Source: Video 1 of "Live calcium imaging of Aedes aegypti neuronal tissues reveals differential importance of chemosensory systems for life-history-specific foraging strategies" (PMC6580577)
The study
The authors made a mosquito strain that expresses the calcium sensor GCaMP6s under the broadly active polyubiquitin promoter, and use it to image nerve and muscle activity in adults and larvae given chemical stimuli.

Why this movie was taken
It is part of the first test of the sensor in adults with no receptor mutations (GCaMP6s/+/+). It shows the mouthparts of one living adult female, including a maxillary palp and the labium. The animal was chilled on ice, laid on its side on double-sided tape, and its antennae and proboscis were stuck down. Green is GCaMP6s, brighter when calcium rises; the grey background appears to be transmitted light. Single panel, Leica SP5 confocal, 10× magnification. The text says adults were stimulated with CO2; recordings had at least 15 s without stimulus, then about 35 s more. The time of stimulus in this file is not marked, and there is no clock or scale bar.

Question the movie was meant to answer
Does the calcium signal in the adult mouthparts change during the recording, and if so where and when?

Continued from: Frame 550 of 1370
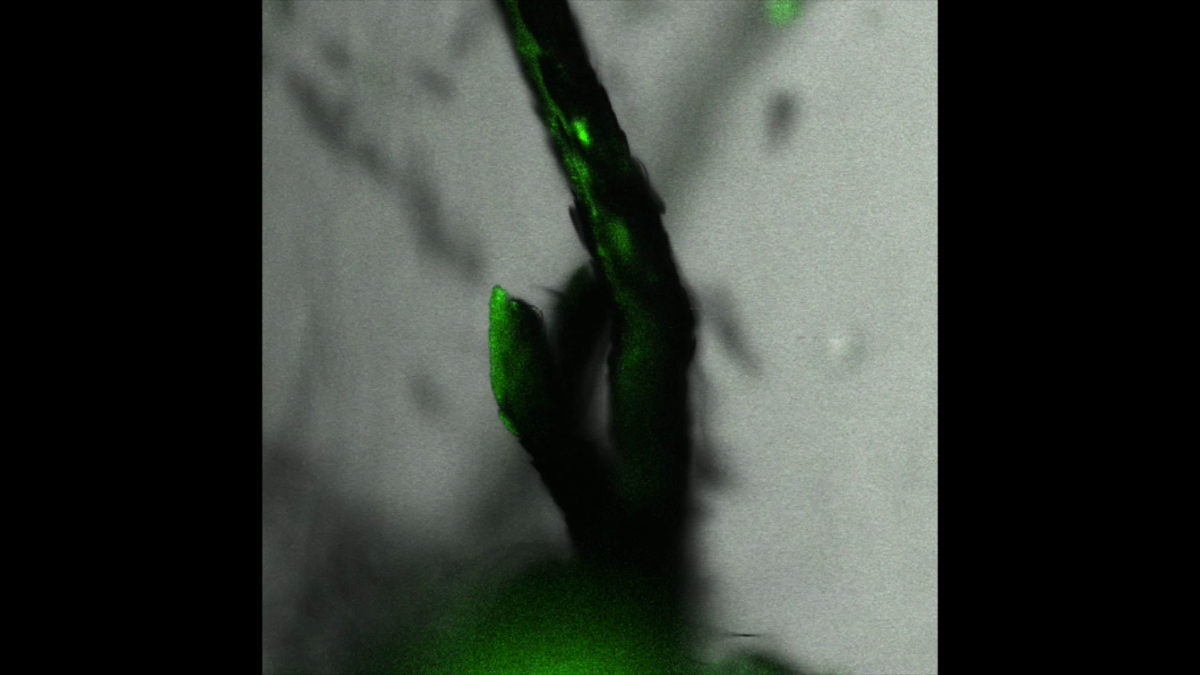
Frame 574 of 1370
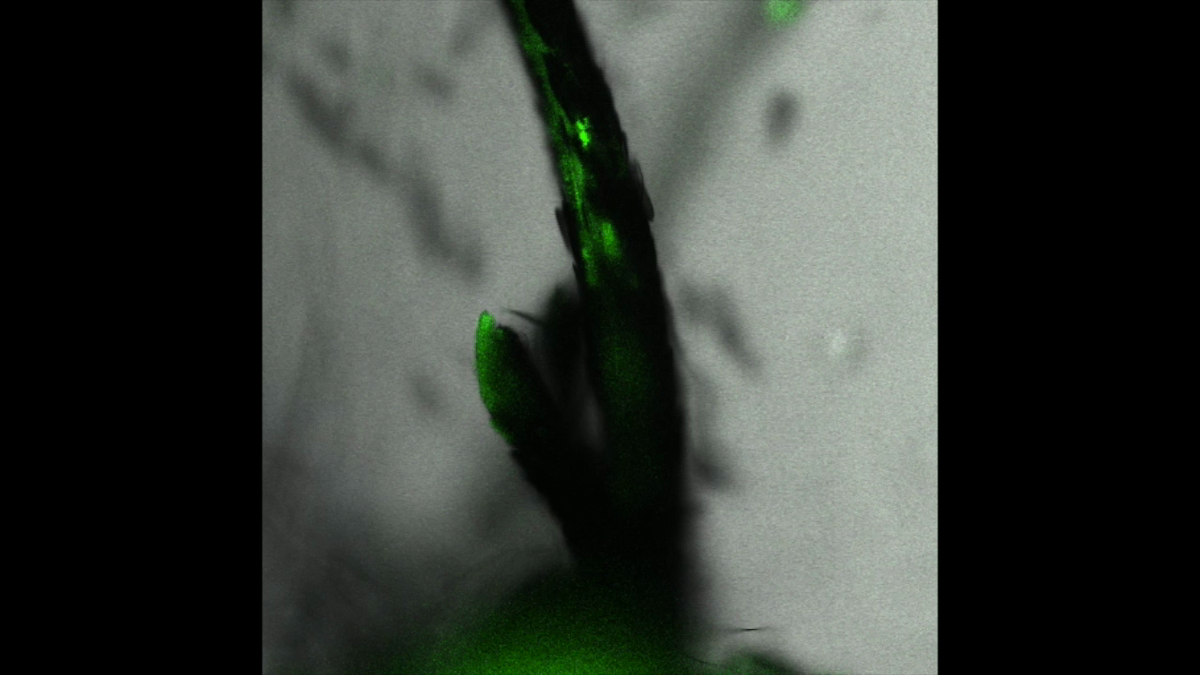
The mosquito's head retreats and the buckled labium straightens. The elbow disappears and the palp and head draw back together, while the labium's compact spot regains its place from before the push, as expected with the proboscis held farther out. Either muscles pull the head back, or they relax and the bent, springy labial cuticle pushes it. The buckled posture was caught in a single scanned image, so it cannot be said how long the push was held; push and release together fit within about 1.7 s if the file covers about 50 s evenly.

With the release the palp's bright edge narrows and dims, while the labial patch brightens and the spot resolves into pieces again, much as before the push. The palp keeps less than a tenth of its extra GCaMP6s signal after one image interval. In mouse sensory neurons the sensor's signal decays with a time constant near 0.7 s (PMC5898788), which would probably leave about a third, so the palp's brightening during the push was probably mainly positional. The labial signals likewise follow posture, and no separate sensory response stands out.

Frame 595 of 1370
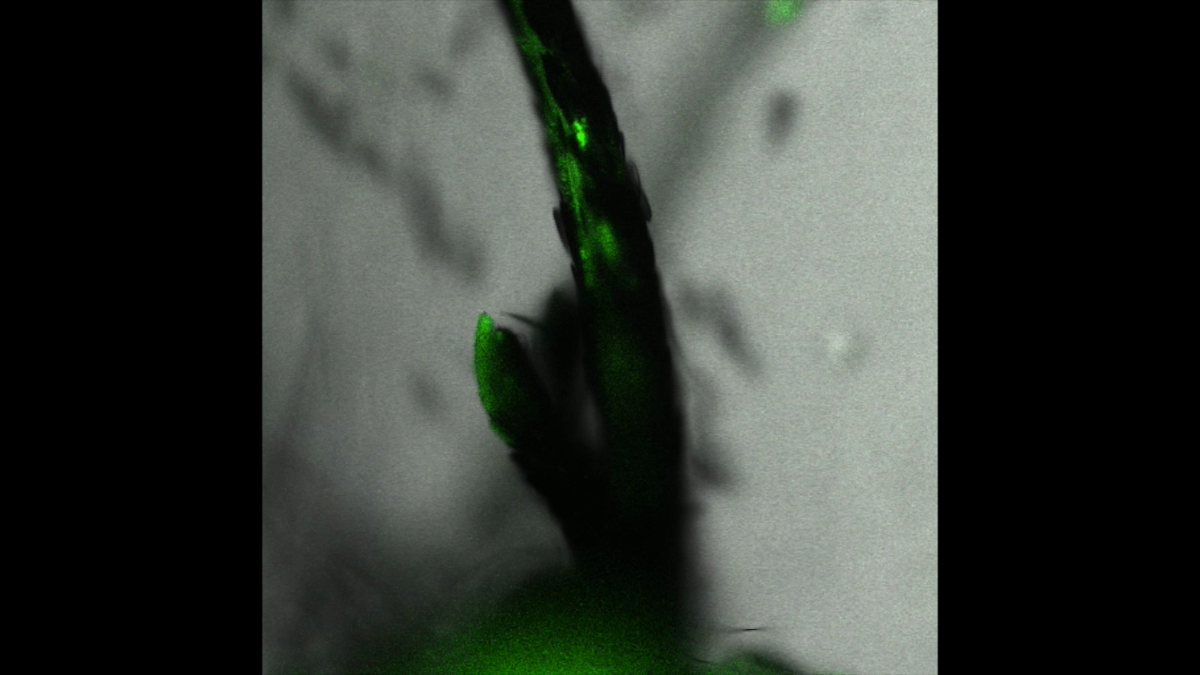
The mouthparts rest after the forward push and release, with no clear rise or fall in calcium. The labium has eased slightly toward the palp side, its outer part a little more than its base, while the palp and head have hardly moved. This small settling probably reflects the springy shaft relaxing against the tape or weak residual muscle tension, not another push.

The palp keeps its bright tip and edge, and the labium's compact spot and the patch nearer the head stay close to their earlier GCaMP6s levels. The strand's fine lines are slightly crisper, and the branch leading toward the spot shows again, which fits a small focus shift. Its return after the buckling supports a real anatomical link, though nerve and slender muscle still cannot be told apart.

If the file covers about 50 s evenly, this is roughly 0.8 s, long enough for a strong response to begin showing; a weak one could still be missed.

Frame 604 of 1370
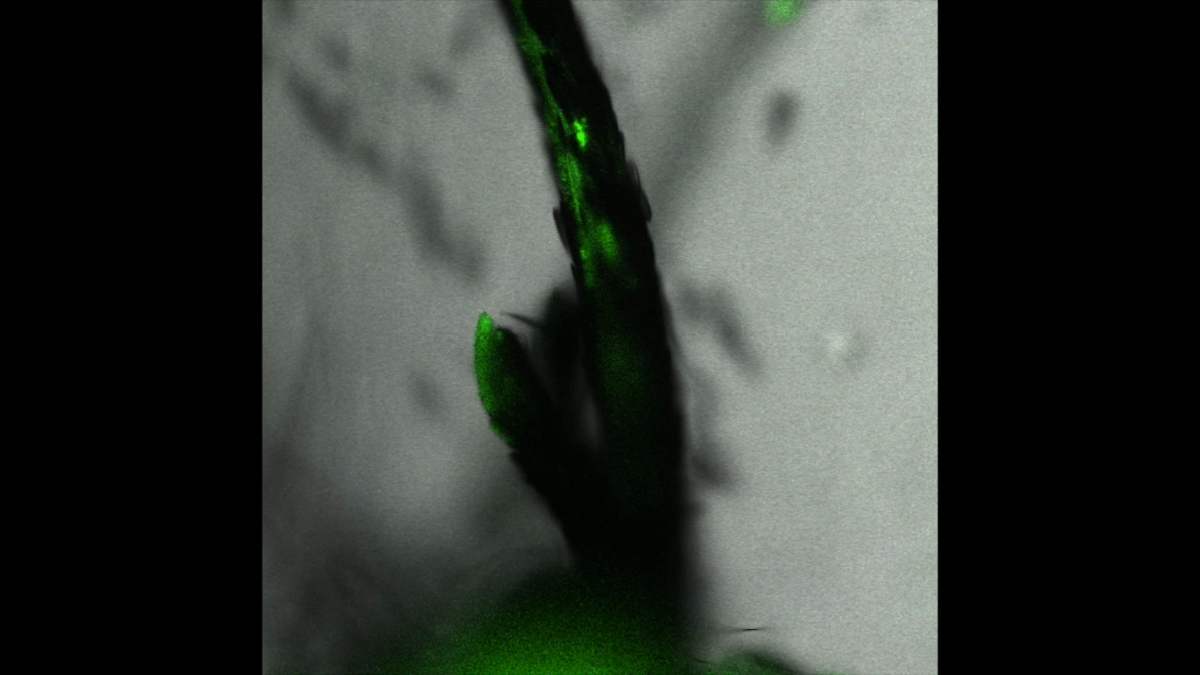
The mouthparts are still shown by the image captured after the release, so nothing new about posture or calcium is recorded here. Whether the labium's easing has stopped, and whether neck muscles are still pulling, must wait for the next image.

The state already captured is informative, though. In the two images taken since the head drew back, the palp's GCaMP6s signal is within a few percent of its level before any movement, and the labium's spot and patch are about a tenth below theirs. The head's glow remains slightly above its earlier level. No strong palp response is therefore left over from the struggle. A weak response in a few palp neurons, or one that has yet to start, remains possible.

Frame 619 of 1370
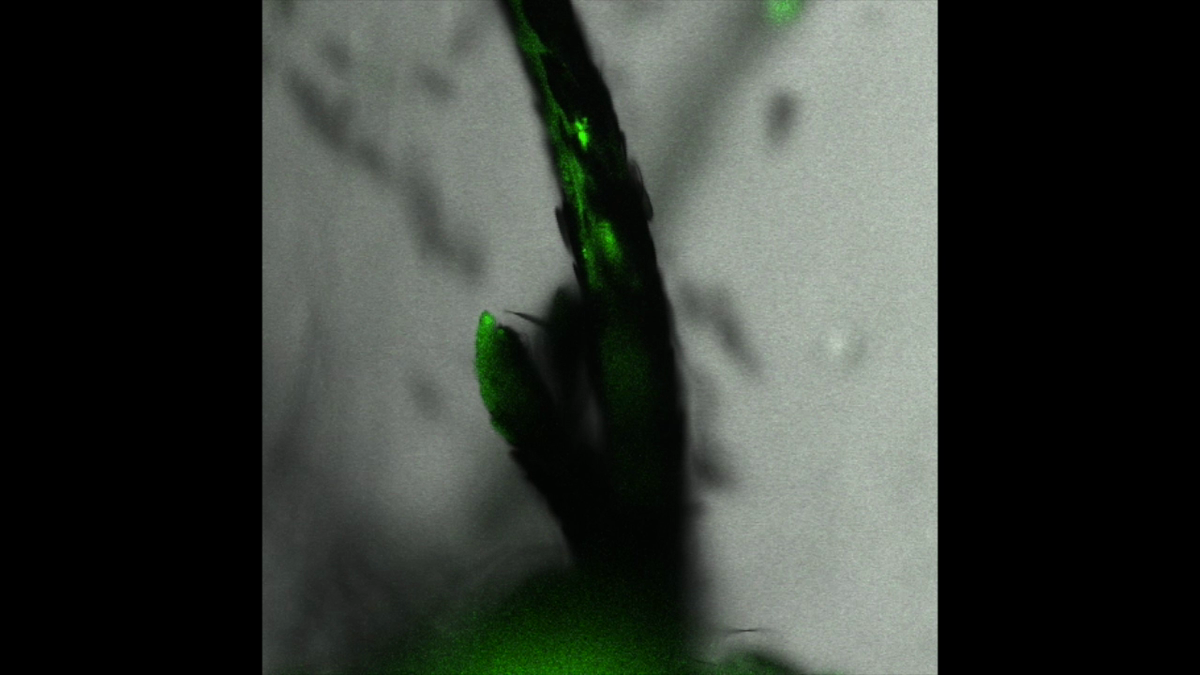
The mosquito makes another small movement that slightly shifts the mouthparts together and tilts them in depth, probably through a weak change in neck or head muscle tension. The palp, the labium and the nearby bristle move a little toward the labium's side, away from the palp's outer edge, while the surrounding debris stays put, so stage drift is unlikely. The labium's compact spot moves only slightly, and no elbow forms, so this is far gentler than the earlier push; passive settling against the tape is also possible.

The palp's outer edge becomes more granular, and the labial streak nearer the head and the strand beside it gain definition. The bristle sharpens at the same time, so refocusing explains these changes better than calcium entry. GCaMP6s shows no distinct rise in either the palp or the labium. The change falls between two neighbouring images, about 0.9 s apart if the file covers about 50 s evenly, and a weak palp response could still lie beneath the focus change.

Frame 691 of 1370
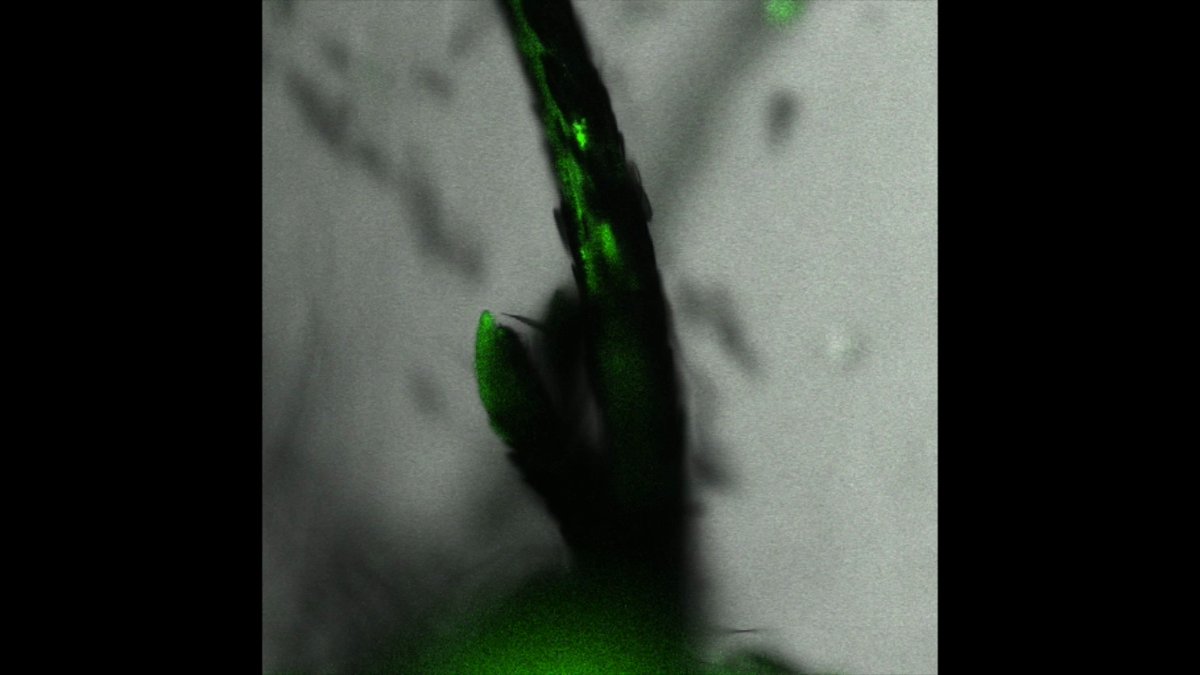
The mouthparts settle into a longer rest, with no clear calcium response in the palp or labium. The labium, nearby bristle and palp tip ease very slightly back toward the palp's outer side, reversing part of the last small shift. This is slow and forms no elbow, so it probably reflects weak muscle tension fading or the springy shaft relaxing against the tape.

The streak nearer the head becomes a little narrower and better defined, while the palp's outer edge loses some of its granular texture. Opposite changes in sharpness during a slight shift fit a small tilt better than calcium entry. GCaMP6s otherwise holds steady in the palp tip and the labium's strand, branch and compact spot.

If the file covers about 50 s evenly, this rest lasts about 2.6 s, ample time for a strong, sustained response to appear. Its absence argues against one having started by now, though CO2 timing is unmarked and weak firing could still be missed.

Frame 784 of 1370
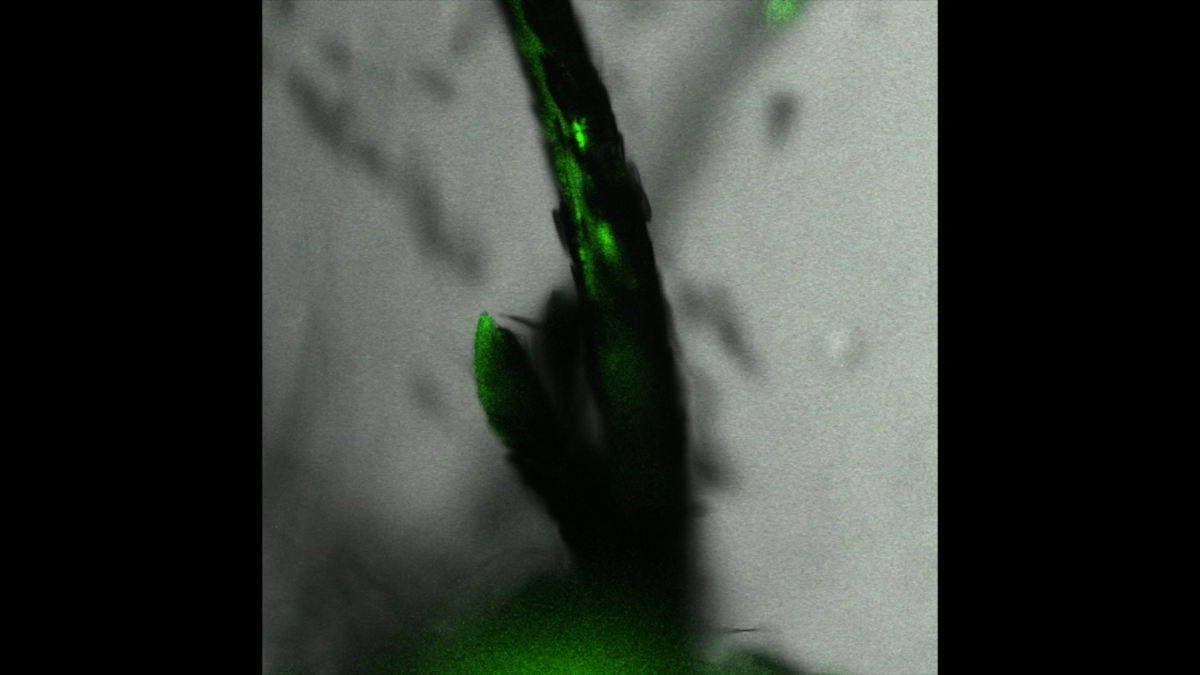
The mouthparts settle slowly through a long quiet period, without a clear calcium response in the palp. The palp tip draws back a little toward the head, mostly near the middle to later part of the interval, and the nearby bristle gradually loses sharpness, while the labium keeps easing toward its starting place. This could be a weak pull by neck muscles or the last easing of tension in the taped animal. It is slow and free of any elbow, unlike the push.

GCaMP6s holds within flicker in the palp's tip and edge. The labium's compact spot brightens by about 7%, regaining part of what it lost during the struggle, and the streak nearer the head looks a little more compact. Both follow the shaft's return, so recovered position and focus explain them better than calcium entry. If the file covers about 50 s evenly, this interval lasts about 3.4 s and now falls well past the earliest possible CO2 onset. A strong, sustained palp response is therefore absent so far, but later stimulation or a weak response remains possible.

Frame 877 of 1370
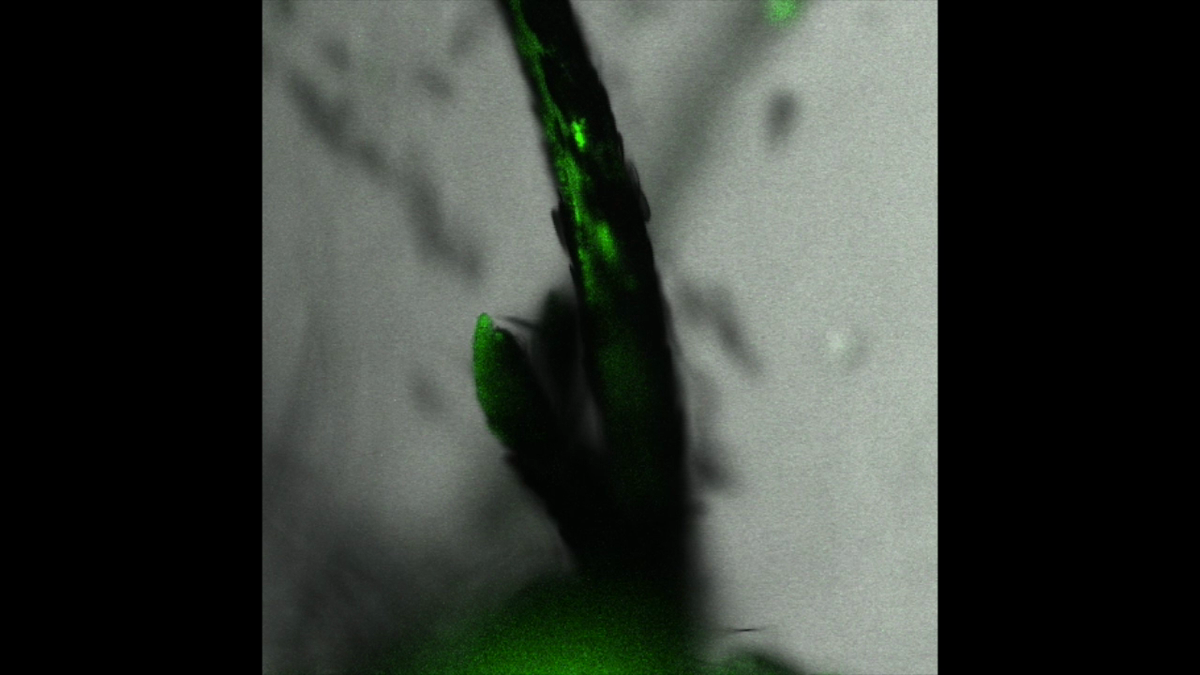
The mouthparts stay at resting calcium, and the animal makes no new struggling movement. The palp and nearby bristle ease outward by a barely detectable amount, while the labium's compact spot stays in place. This probably reflects slow relaxation of the springy mouthparts or fading neck-muscle tension, since it has none of the abruptness of the earlier push and release.

GCaMP6s in the palp tip and edge, and in the labium's strand and spot, holds within flicker. The streak nearer the head ends slightly softer and more spread out as the bristle also loses some sharpness, so a small tilt explains it better than falling calcium.

If the file covers about 50 s evenly, this is some 17 s past the earliest possible CO2 onset. A stimulus given at that time has evoked no strong, lasting response visible in this plane. Later delivery remains possible, as does a weak response in a few palp neurons, diluted by sensor in surrounding cells.

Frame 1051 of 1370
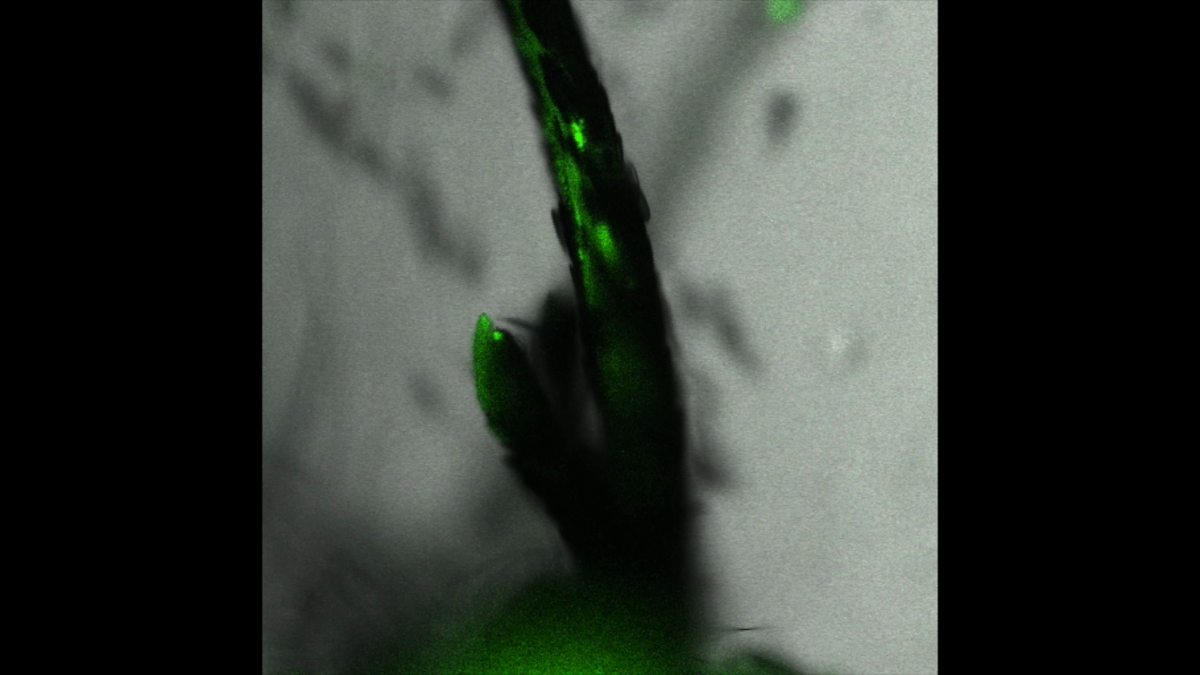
A small point just behind the palp tip, on the side facing the labium, steadily gains GCaMP6s signal. It has been faintly present since the start of the movie at a nearly constant level, apart from brief brightening during the struggle. It now climbs image by image to more than two and a half times that level, while the rest of the palp stays within about 2% and the palp tip holds position.

Its size suggests one cell, a tight cluster or a sensillum, and calcium is probably rising there, perhaps in a sensory neuron. The climb takes about 6 s if the file covers about 50 s evenly, slow for the onset of a CO2 response, which should involve many of the roughly 35 peg sensilla counted in a female (PMC3128099). Slow calcium loading in a stressed or non-neuronal cell is also possible.

Focus drift is a weaker explanation than for the earlier changes. The point brightens without clearly changing size, the nearby bristle keeps its sharpness, and the labium shifts by a barely detectable amount with no separate response. A very slight change in depth, carrying a small bright cell into the focal plane, still cannot be ruled out.

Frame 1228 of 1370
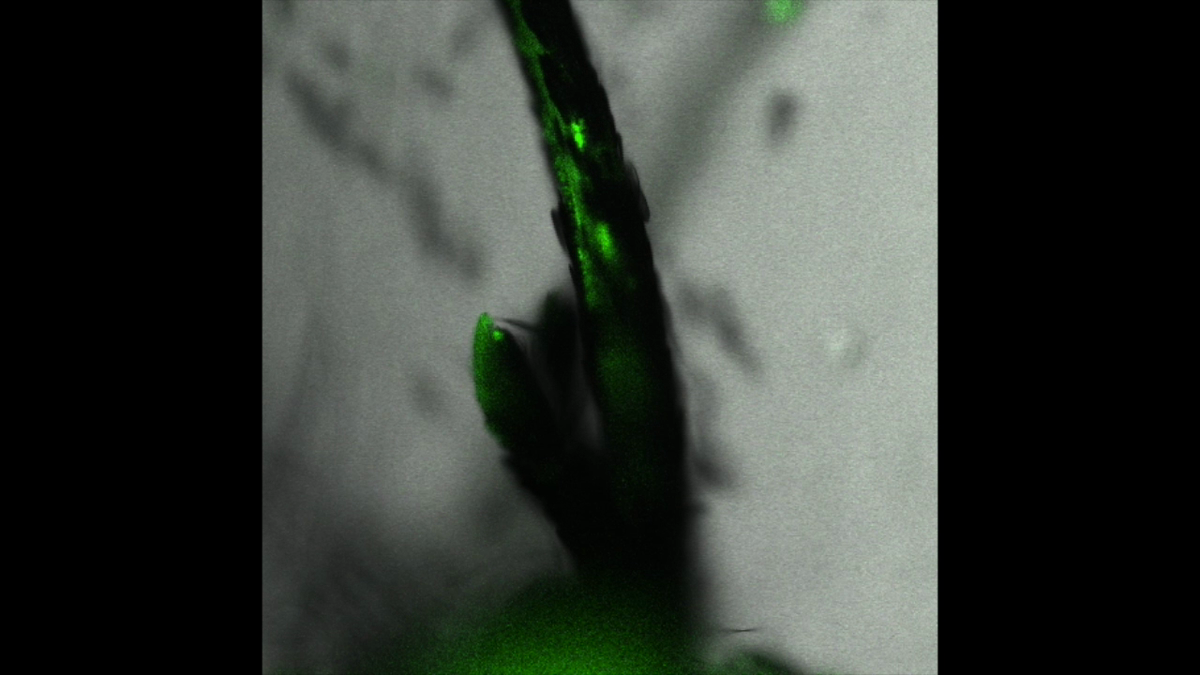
The bright point near the palp tip gains a little more GCaMP6s signal, reaching about three times its resting level, holds it through most of this interval, then weakens by about a quarter by the end. If the file covers about 50 s evenly, the plateau lasts roughly 5 s and most of the dimming falls between the last two captured images, within about 1 s. A plateau fits sustained high calcium in one neuron or a small cluster, but also a sensor-rich cell that had drifted into focus.

As the point dims, the palp and the nearby bristle keep their position and sharpness, so nothing in the palp shows a tilt. Falling calcium is therefore a reasonable reading. In the labium, the streak nearer the head brightens by a few percent and looks narrower over the same images, while the compact spot stays level. That may be a very small shift of the shaft, perhaps from neck-muscle tension, and it leaves a slight change in depth possible for the point as well. The rest of the palp stays level, with no sign of the broad activation expected if many CO2 neurons responded strongly.

